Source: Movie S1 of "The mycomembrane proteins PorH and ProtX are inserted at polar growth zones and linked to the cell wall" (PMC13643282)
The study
These rod-shaped bacteria have an outer membrane made of mycolic acids, the mycomembrane. The authors study how proteins, including the small porin PorH, are assembled into it, using epitope tags that can be detected from outside the cell.

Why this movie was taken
It follows PorH surface assembly in live, growing cells. The cells lack native porH and carry an ALFA-tagged PorH under an IPTG-inducible promoter (ΔporH Ptac::porH-ALFA). They sit on an agarose pad containing 500 µM IPTG and 12.5 nM Atto488-labelled anti-ALFA nanobody. Green reports nanobody bound to tag exposed at the cell surface; protein inside the cell is not expected to be labelled. Panels, left to right: merge, PorH (green), phase contrast (PC). Widefield imaging, one frame every 2.5 min; clock in minutes at top left. Three examples are shown, numbered at top left (1 in the first frame, 3 in the last); the last frame reads 97.5 min, though the caption says 2 h. Scale bar 2 µm.

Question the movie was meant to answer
When and where does PorH become detectable on the cell surface as the cells grow and divide?

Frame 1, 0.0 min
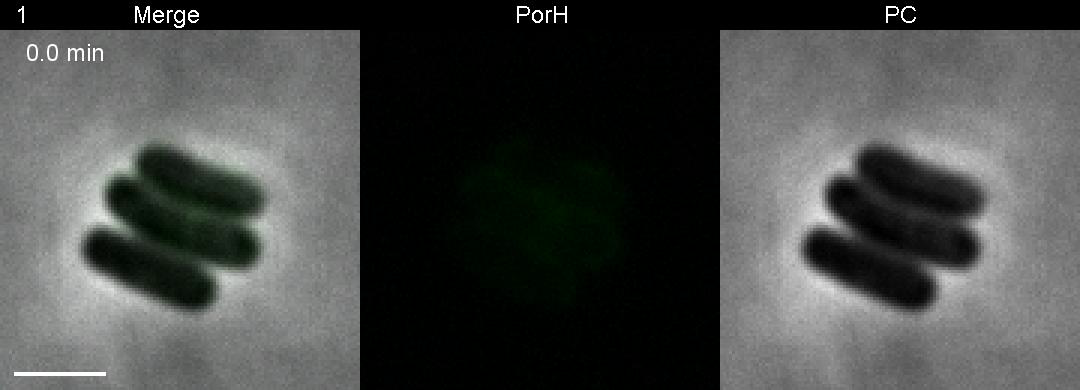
*Corynebacterium glutamicum* builds a layered envelope: a plasma membrane, peptidoglycan, arabinogalactan, and an outer mycomembrane of mycolic acids, some bound to the arabinogalactan and others in free trehalose lipids. From other work, the rods elongate by inserting new wall at their poles, then divide at a septum whose two faces become the daughters' new poles. Small solutes cross the mycomembrane through porins. PorH is a very short one (57 residues, with no recognised export signal) that forms channels with PorA and carries a mycolic acid modification (PMC11927696). How it crosses the envelope and where it inserts are much less clear.

Here IPTG switches on PorH-ALFA in cells lacking native porH, and the nanobody, presumably too large to cross an intact envelope, binds only tag exposed outside. The signal therefore reports the end of a pathway, after synthesis, export and insertion. Growing poles, septa and the older sidewall are all candidate sites.

At the start, three rods about 3–3.5 µm long lie side by side, smooth and phase-dark as intact cells should be, with no clear constriction. Surface PorH is close to undetectable: a dim haze covers the group, slightly stronger around the middle of the middle rod, with no outline or polar cap. That haze could be autofluorescence, unbound nanobody or slight promoter leak, so this frame serves as the baseline.

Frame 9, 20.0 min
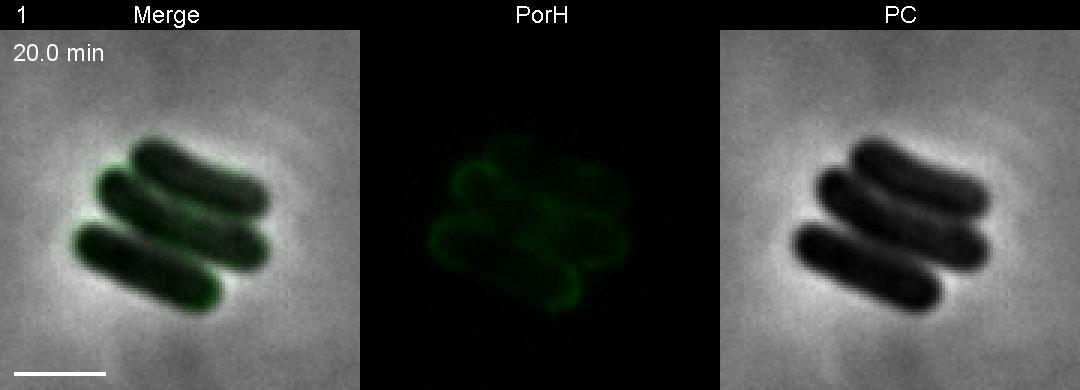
The cells have begun displaying PorH, and new signal appears mainly at the poles, where this species inserts new wall. The signal stays close to baseline through about 12.5 min, with at most faint outlines. From 15 to 20 min it forms distinct caps at both ends of the lowest rod and at one pole of the middle rod especially, with weaker signal along the sides. The lowest rod's free flank is dimmer than its poles, so neighbour contact blocking the nanobody cannot fully explain the pattern. The middle rod also carries two faint patches on opposite flanks near mid-length. They were there in the first minutes, before the caps, and strengthen only slightly at 20 min, so they may reflect leaky expression or two cells overlapping.

The rim-like distribution fits tag exposed in the envelope. The lag must combine IPTG entry, synthesis, export, insertion and nanobody binding, which at 12.5 nM may itself take minutes. New PorH probably enters where fresh mycomembrane is being built, though easier tag access at poles remains possible. The uppermost rod is fainter, perhaps from slower induction.

Meanwhile the rods lengthen by roughly a tenth, so they are growing, with no clear constriction yet.

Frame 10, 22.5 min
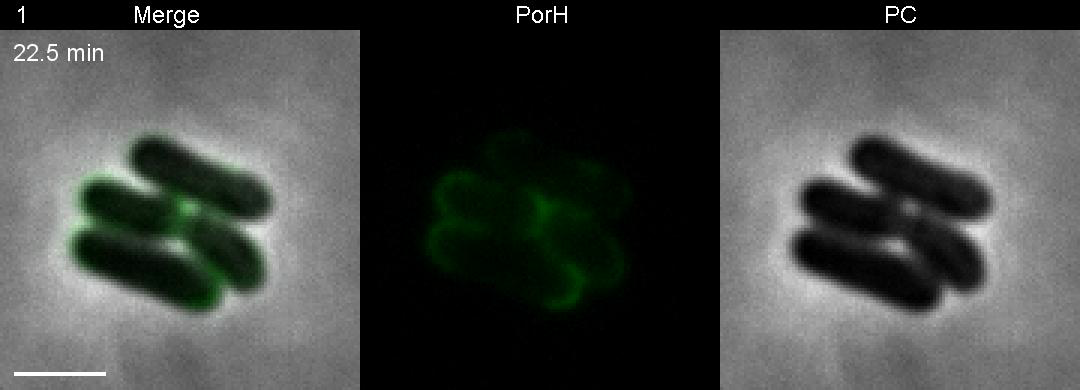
The middle rod has just separated into two daughters by what looks like V-snapping, the abrupt separation known in corynebacteria and their relatives, which takes about 10 milliseconds in this species (PMC4999543). In one 2.5 min interval it goes from nearly straight to two shorter rods meeting at an angle, with clefts between them. The neighbours on both sides probably limit how far they swing. Growth alone is too slow for this, so the septum was probably already complete, with the outer wall holding the halves together until it broke under stress. The earlier lack of constriction therefore did not mean this cell was undivided.

Surface PorH at the junction roughly doubles in this single interval, while the rods' old poles gain less than half. The junction lies where the two faint mid-flank patches sat before, so the division site was not wholly unmarked, although no line crossed the cell. PorH may have been inserted in the septal mycomembrane but hidden from nanobody until the split, or it may be arriving now. The speed favours sudden exposure, but adjoining envelopes would also add brightness. The other rods remain unsplit, with PorH still strongest at the lowest rod's poles.

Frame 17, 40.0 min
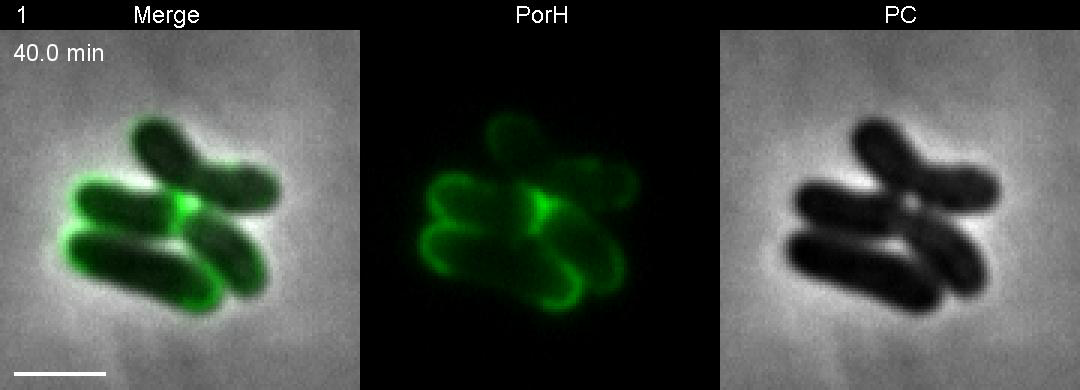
The cells keep adding PorH to their surface, most strongly at the new poles of the middle pair, which become the brightest site in the group. Their gain is front-loaded: the junction signal rises about fivefold from 20 to 30 min, when old poles only a little more than double, and then slows. A burst lasting several minutes around the split fits septal tag becoming accessible and nanobody taking minutes to bind it. The further climb to 40 min suggests continued insertion as well, and several envelopes overlapping in the cleft would add brightness. The old poles rise more evenly, with labelling extending along the flanks, while the lowest rod's mid-flank stays dimmer.

Between 37.5 and 40 min the uppermost rod V-snaps, its daughters hinging abruptly away from the neighbours. Its fresh junction shows no comparable PorH flash, so little tagged PorH was apparently ready and accessible there. This cell has been dim throughout, however, so weak expression could explain that. The lowest rod remains unsplit, without a clear septal band.

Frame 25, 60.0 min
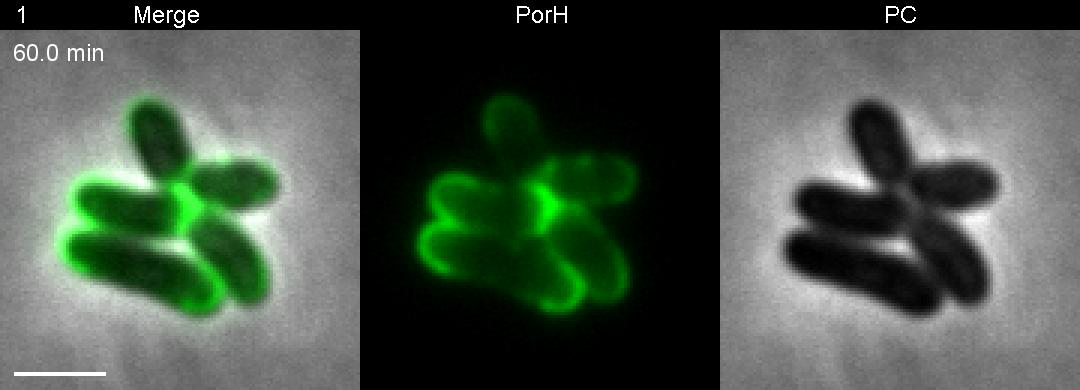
The cells keep loading PorH onto their surfaces, and no new division occurs. The middle pair's new poles remain the richest site, but their junction reaches the top of the display range at about 45 min, so its broadening afterwards does not show how much more PorH arrives. Neighbouring new poles also crowd together there. Old poles and flanks strengthen, so the coat is becoming more continuous while keeping its polar bias. That could reflect sidewall insertion, spread from the poles or nanobody still binding.

The upper daughters fold further, from roughly 150° between them at 40 min to about 120° by 45–47.5 min, probably as remaining wall connections yield, and then hold. Only later does modest PorH signal appear around their junction, consistent with insertion after separation. Their outlines also diverge: one gains patchy rim signal, while its sister stays dim. Part of that difference is inherited, because its clearest flank patch already lay on the mother rod in the first minutes and has hardly moved since. Unequal surface delivery or focus might add to it.

The lowest rod is still unsplit. A small PorH spot has appeared by about 47.5 min on its mid-flank facing the middle pair, possibly a septal edge, but no line crosses the cell.

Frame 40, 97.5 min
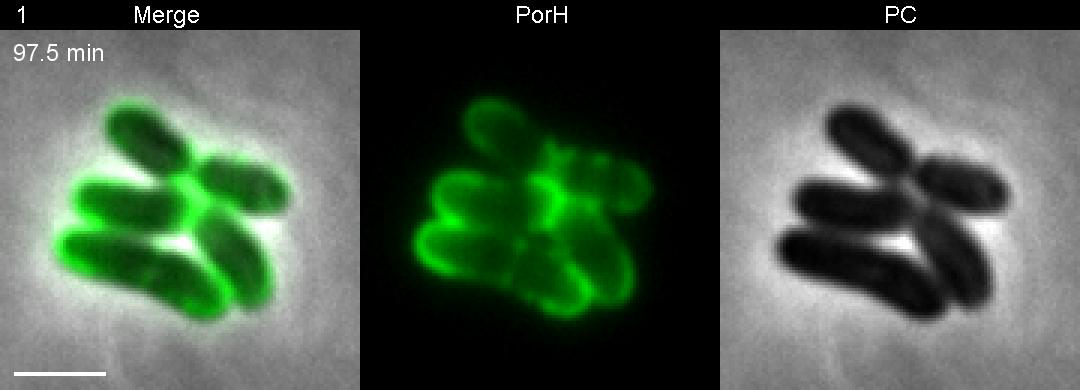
The lowest rod now appears to be preparing to divide, and its division site acquires PorH signal before the cell visibly splits. A faint transverse line grows from the spot on its mid-flank, first traceable at about 65–67.5 min and clear by 72.5 min, then becoming more punctate by 97.5 min, while phase contrast still shows one continuous, bent rod. If the nanobody labels only exposed tag, it must reach at least part of the septum before snapping, perhaps through an opening in the outer wall that starts on one side. PorH is then probably inserted as the septal mycomembrane forms. Signal from the upper and lower surfaces at the septal edge could also look like a line.

The upper daughters swing back: the angle between them widens from about 120° to about 155°, so the pair is straightening again. Polar growth against the neighbours could push them round, but no force is visible.

Elsewhere old poles and flanks fill in, and total PorH signal levels off after about 82.5 min; the young-pole junction and one old pole are clipped in the display. The dim upper daughter gains a clearer rim, so its difference from its sister was at least partly delay. That sister keeps its patches in place, suggesting PorH stays where it was inserted. The cells lengthen only modestly and none separates.

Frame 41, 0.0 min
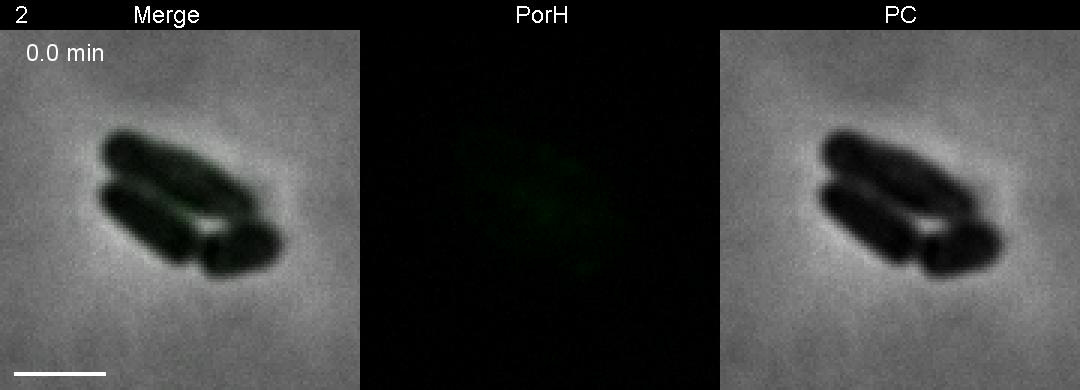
The movie restarts with a second, separate group of cells, so PorH display is back at its starting point. Nothing has been lost from the first group. Surface PorH is again close to undetectable: a very dim haze covers the cells, without outlines or polar caps. It is strongest near the middle of the long rod, on the side touching its neighbour, with a fainter patch on the opposite flank and a speck in the shortest cell near where it meets its sister. These patches are too weak to prove surface assembly, but they recall the mid-cell haze of example 1's middle rod and could come from slight promoter leak. The low baseline in an independent group supports reading the later signal in example 1 as newly exposed PorH.

One rod, nearly 4 µm long, lies against two shorter cells that meet end to end at an angle, probably sisters that V-snapped before imaging began. If so, their facing poles were already exposed before PorH was displayed, and signal arriving there would point to insertion after separation. The long rod has a slightly uneven flank but no clear constriction, and may be the next to divide, since in example 1 a hidden septum preceded snapping.

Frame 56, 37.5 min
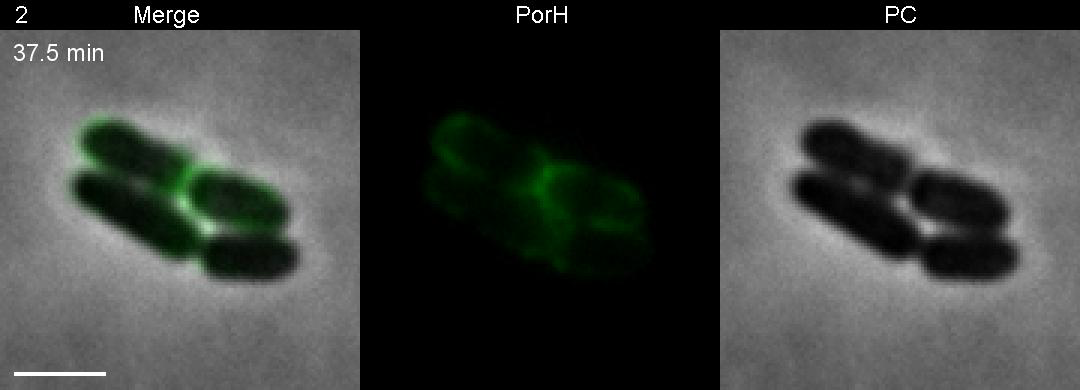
The long rod divides, and its two new poles become the strongest site of PorH display. Before that, surface PorH rises from about 17.5–20 min as a cap on one old pole and, somewhat brighter, as two patches on opposite flanks beside the future division site. Those patches were already faintly present at the start. They form no line across the cell, but they show that PorH near a division site can be visible before separation. By 25 min a notch and slight kink mark the division site and PorH outlines the junction.

The gap then widens, and the junction signal climbs evenly, roughly doubling to 37.5 min with no jump at the split. Continued insertion after separation therefore fits better than a single unmasking, although adjoining envelopes and slow nanobody binding also contribute. The daughters stay almost in line, probably held by the neighbour alongside; confinement also favours straight separation in snapping mycobacteria (PMC4999543).

The presumed older sisters below also gain some PorH at their facing poles, where a hidden septal pool is unlikely. They remain dimmer overall, perhaps because they express less or because younger poles insert more. The shorter one lengthens by roughly a seventh yet stays dim, so growth alone does not set how much PorH is displayed.

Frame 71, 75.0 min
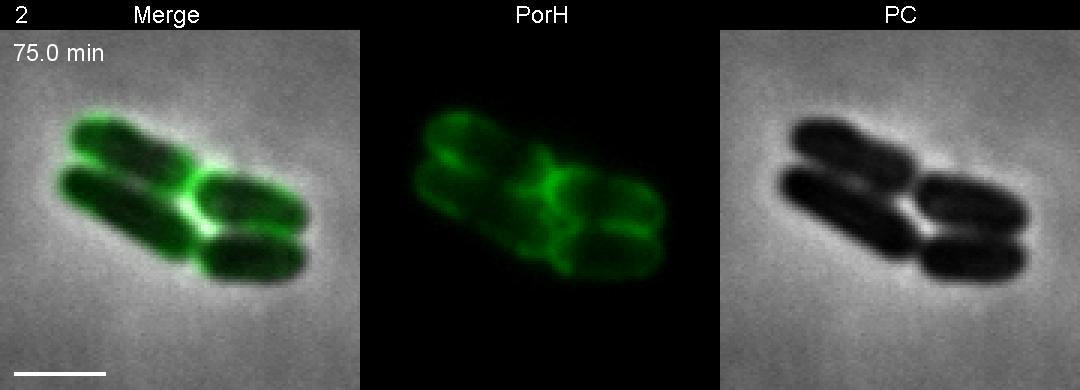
The cells spread PorH over more of their surface, and the dim lower sisters partly catch up. Both gain clearer rims from about 50 min, and the longer one later develops a distinct old-pole cap, though its old and young poles still reach only about half the brightness of the upper pair's. Their earlier dimness was therefore at least partly delay, not a fixed inability to display PorH. Their facing poles also keep gaining signal long after separation, supporting post-division insertion.

The upper pair's young poles remain among the richest sites, but no longer stand out so strongly as old poles and flanks strengthen. The bright line between the two side-by-side daughters probably includes both envelopes.

No cell divides, and lengthening is only roughly a tenth, while total PorH signal rises more than twofold. Surface growth alone therefore cannot account for the filling-in: PorH may enter existing mycomembrane or spread from poles, while nanobody continues binding. No convincing septal band appears.

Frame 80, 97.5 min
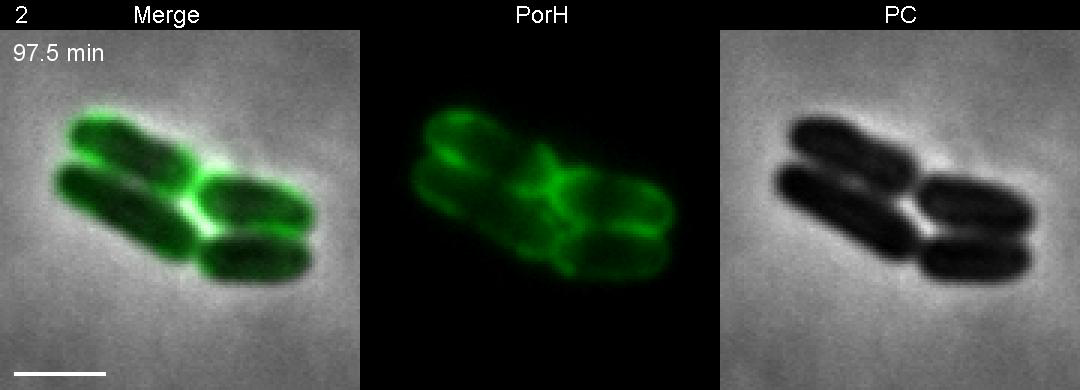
The cells go on gaining PorH, but the gain slows and shifts away from the division site. Total signal rises by about a quarter in these last 22.5 min. The young-pole junction is flat, while the upper pair's old poles brighten by roughly a quarter. The fresh division site was therefore the richest early and levels off first, whereas the old poles keep inserting PorH or binding nanobody. The junction is below the top of the display range here, so its levelling is not clipping; local nanobody depletion, bleaching or filled binding sites could contribute.

The stable pattern suggests that PorH spreads slowly within the mycomembrane. The upper cell keeps a dim mid-flank between its labelled poles, whereas freely diffusing protein would probably even out over a rod this short. Continued polar insertion could also maintain that difference, but bleaching in the paper's companion movie supports slow spread: PorH barely returns within a minute, while a mycomembrane lipid probe largely does.

Growth is slow: the group lengthens by only about 4%, mainly seen as its outer poles moving apart. Nutrient or oxygen limits on the pad, or light stress, may contribute. No cell divides and no convincing transverse PorH line forms before a split.

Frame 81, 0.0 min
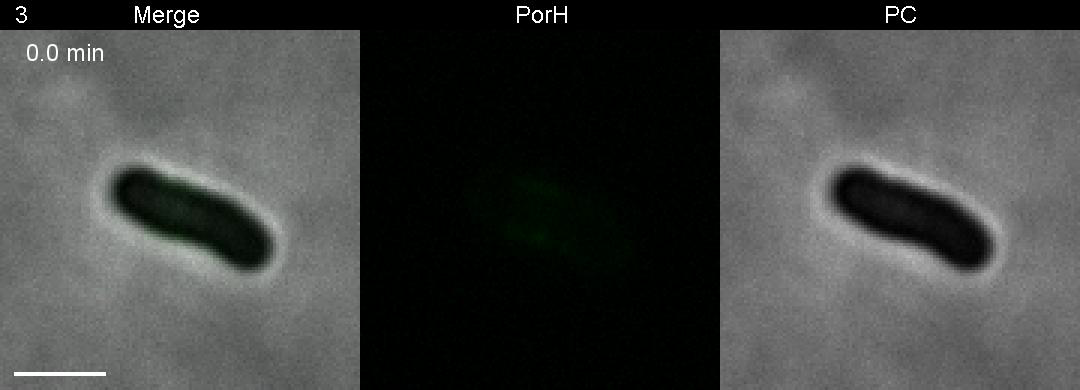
The movie restarts with a third example, so the loss of signal is a change of cell, not removal of PorH. This rod displays almost no surface PorH yet, with no polar cap or transverse line. Its haze is very dim, but near mid-cell it is strongest as two patches facing each other on opposite flanks, brighter at the edges than in between. An edge-weighted pair looks more like label on the surface than autofluorescence filling the cytoplasm. A little PorH from promoter leak, or nanobody sticking non-specifically, could produce it. Mid-length patches in the other two groups lay where cells touched; here no neighbour can explain them.

The cell is nearly 4 µm long, phase-dark and gently bent, with no clear constriction. It is as long as the rod that divided early in example 2, so it is probably late in its cycle and may already hold a septum that phase contrast cannot show.

Because it lies alone, no neighbour blocks the nanobody, adds its own envelope signal or restrains snapping. Early polar labelling here would therefore be stronger evidence for polar insertion, and septal signal before separation would be easier to recognise.

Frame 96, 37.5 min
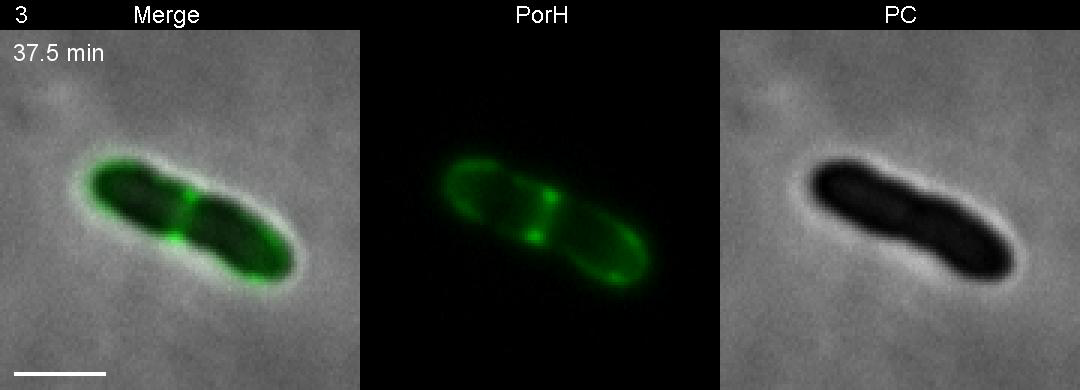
The rod displays PorH first and most strongly at its division site, before its halves visibly snap apart. Signal stays near baseline through 12.5 min, when only the faint paired flank patches beside mid-cell and very weak polar rims show. At 15 min a spot brightens at one edge of the septum, at the end of those patches, and by 17.5–20 min it is two to three times brighter than the rims at both old poles. The opposite edge follows at about 20 min, with a dimmer line between them, and all strengthen to 37.5 min, while the flanks beside the septum stay dimmer.

The rod lengthens by roughly a quarter and its notch deepens slightly, but it does not hinge. This strengthens example 1's hint that septal tag becomes accessible before snapping, and without neighbours, the pattern cannot come from blocking or borrowed envelope signal. The one-sided start may mean the outer wall opened there first, letting nanobody in; perforations do form around the division site before separation in snapping bacteria (PMC4999543). A ring of PorH at the groove seen side-on would look similar, so labelling deep in the septum is unproven.

The initial mid-cell patches lay beside this site and hardly change until 15 min, so slight promoter leak remains possible.

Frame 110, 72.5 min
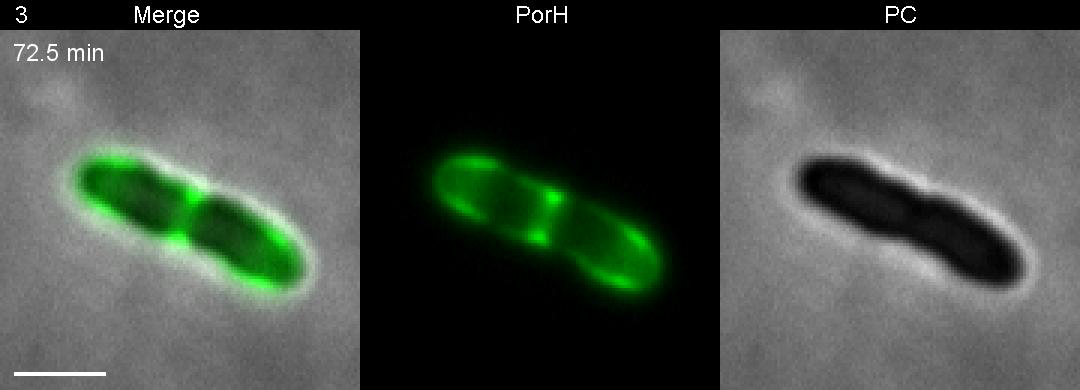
The rod keeps displaying PorH at its division site and around both old poles, and it still does not snap. Surface tag has now been detectable at the septum for nearly an hour, with steady brightening at its edges, so separation is not required for PorH to appear there. Sudden unmasking becomes a less general explanation for the bright young poles in the other examples. The line between the edges stays dimmer and never splits in two, so a surface ring and labelled septal faces still cannot be told apart.

The old poles at least double and approach the septal edges, mostly along their shoulders. The flanks midway between pole and septum also gain, by about one and a half to twofold, but stay roughly three times dimmer than the poles. Some of that gain is probably blur from the bright sites. These flanks are probably older mycomembrane made before induction, which takes up little PorH and receives little by spreading. In the companion movie of prelabelled cells, PorH likewise stays patchy for two hours while a mycomembrane lipid probe remains even. Projection brightens cell edges, but cannot explain dim edges there.

The rod lengthens by only about a tenth while its signal doubles, so PorH and nanobody must also keep accumulating in existing polar envelope.

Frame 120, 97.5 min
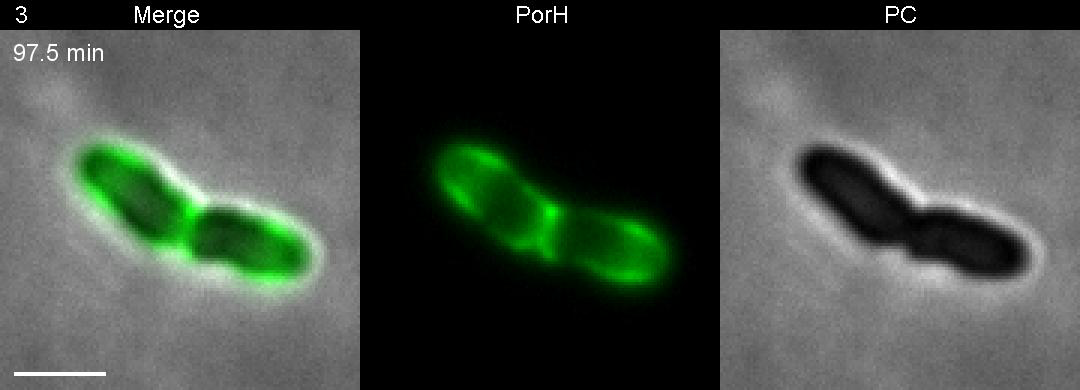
The rod now separates by V-snapping, about an hour after PorH became detectable at its septum, which confirms that this was a true division site labelled before visible separation. The halves kink by 77.5 min and hinge clearly by 80 min, reversing the cell's slight earlier bend. They rotate a little more to about 85 min, some 35° in all, then hold their angle. The outer wall probably tears on one side, where the cleft gapes, while wall on the other side acts as a hinge.

The edge that gapes is the one that labelled first, an hour before. That fits an early local opening in the wall that later becomes the tear, but one cell could match by chance, and by 72.5 min the hinge-side edge had become slightly brighter. Snapping brings no PorH flash: total signal stays flat across it, and the gaping edge's bright spot dims as it splits, arguing against release of a big hidden pool. Instead the cross-line brightens gradually by about a third and forks at the open cleft, as expected if PorH lines both new poles, although tilt and overlap contribute.

The old poles stay bright with little gain, while parts of the flanks fill in modestly, preserving the bias toward poles and septum.

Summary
*C. glutamicum* elongates at its poles and divides at a septum that becomes two new poles. IPTG induces PorH-ALFA, which the cells must make, export and insert into the mycomembrane before the external nanobody can bind. All three examples start near baseline, although the rods that later divide at 22.5 min (example 1), 25 min and 77.5 min carry faint patches on opposite flanks near mid-cell from the start. Surface PorH rises from about 15–20 min, mainly at old poles in example 1, at an old pole and beside the future division site in example 2, and first at one septal edge in example 3.

Two rods in example 1 V-snap, by 22.5 and 40 min, and example 2's long rod divides at about 25 min. Young poles then gain PorH, in a burst around the first split but evenly in example 2. The upper daughters of example 1 fold to about 120°, then swing back to about 155°. Example 3's lone rod labels its division site from 15 min but snaps only at about 77.5–80 min, without a PorH flash. Poles and flanks fill in later, yet polar and septal bias persists to 97.5 min. PorH therefore probably enters mainly where envelope is being built and spreads slowly.

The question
The movie answers this partly. Surface PorH becomes detectable about 15–20 min after imaging starts, at old poles and division sites, then strengthens at young poles and extends along flanks. Example 1 at 40 min and example 2 at 37.5 min show enriched new poles; example 3 from 15 to 72.5 min shows division-site labelling before visible separation, and its 97.5 min frame confirms division there. Example 1's lowest rod repeats the order, with a spot on one flank from about 47.5 min and a line across it from about 65–67.5 min, but it does not split.

The "when" includes expression and nanobody-binding delays, so insertion may be earlier. The "where" is tag accessibility, not insertion itself, and widefield cannot separate a surface ring from labelled septal faces. Example 1's brightest junction is clipped in the display from about 45 min, so its later course is unknown. Only a few cells are shown, with no uninduced or untagged control, so the faint patches at the start cannot be assigned to leak or background.

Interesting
1. The flanks of example 3 stay about three times dimmer than its poles at 72.5 min, and a flank patch on example 1's upper rod keeps its place to the end, suggesting PorH barely moves through older mycomembrane. I am fairly sure, because the paper's bleaching movie shows PorH hardly recovering in a minute while a mycomembrane lipid probe largely does, and its dilution movie shows prelabelled PorH staying patchy for two hours. The S-layer protein PS2 of this species is also non-diffusing and added at poles (PMC12337289). Pulse-chase with two nanobody colours would show directly where new PorH enters.

2. Example 3's septum labels on one edge first, stays accessible for about an hour, and then gapes on that same edge when it snaps. The outer wall may open locally and early, as perforations seen around the division site of snapping bacteria suggest (PMC4999543), although PorH at a surface groove would look similar. The observation is fairly secure, its cause uncertain. Super-resolution imaging of many cells with wall, mycomembrane and PorH labels, plus size-graded probes, would test whether the first-labelled edge predicts the tear.

3. Sister cells differ: after the 40 min snap in example 1, one upper daughter carries patchy signal while the other lags. One patch was inherited from the mother's flank, so an immobile coat can make sisters unequal; unequal delivery or pole age may add to it. I have low confidence, because focus, expression and few cells confound it. Z-stacks of many sister pairs, with a cytoplasmic reporter from the same promoter, would test it.

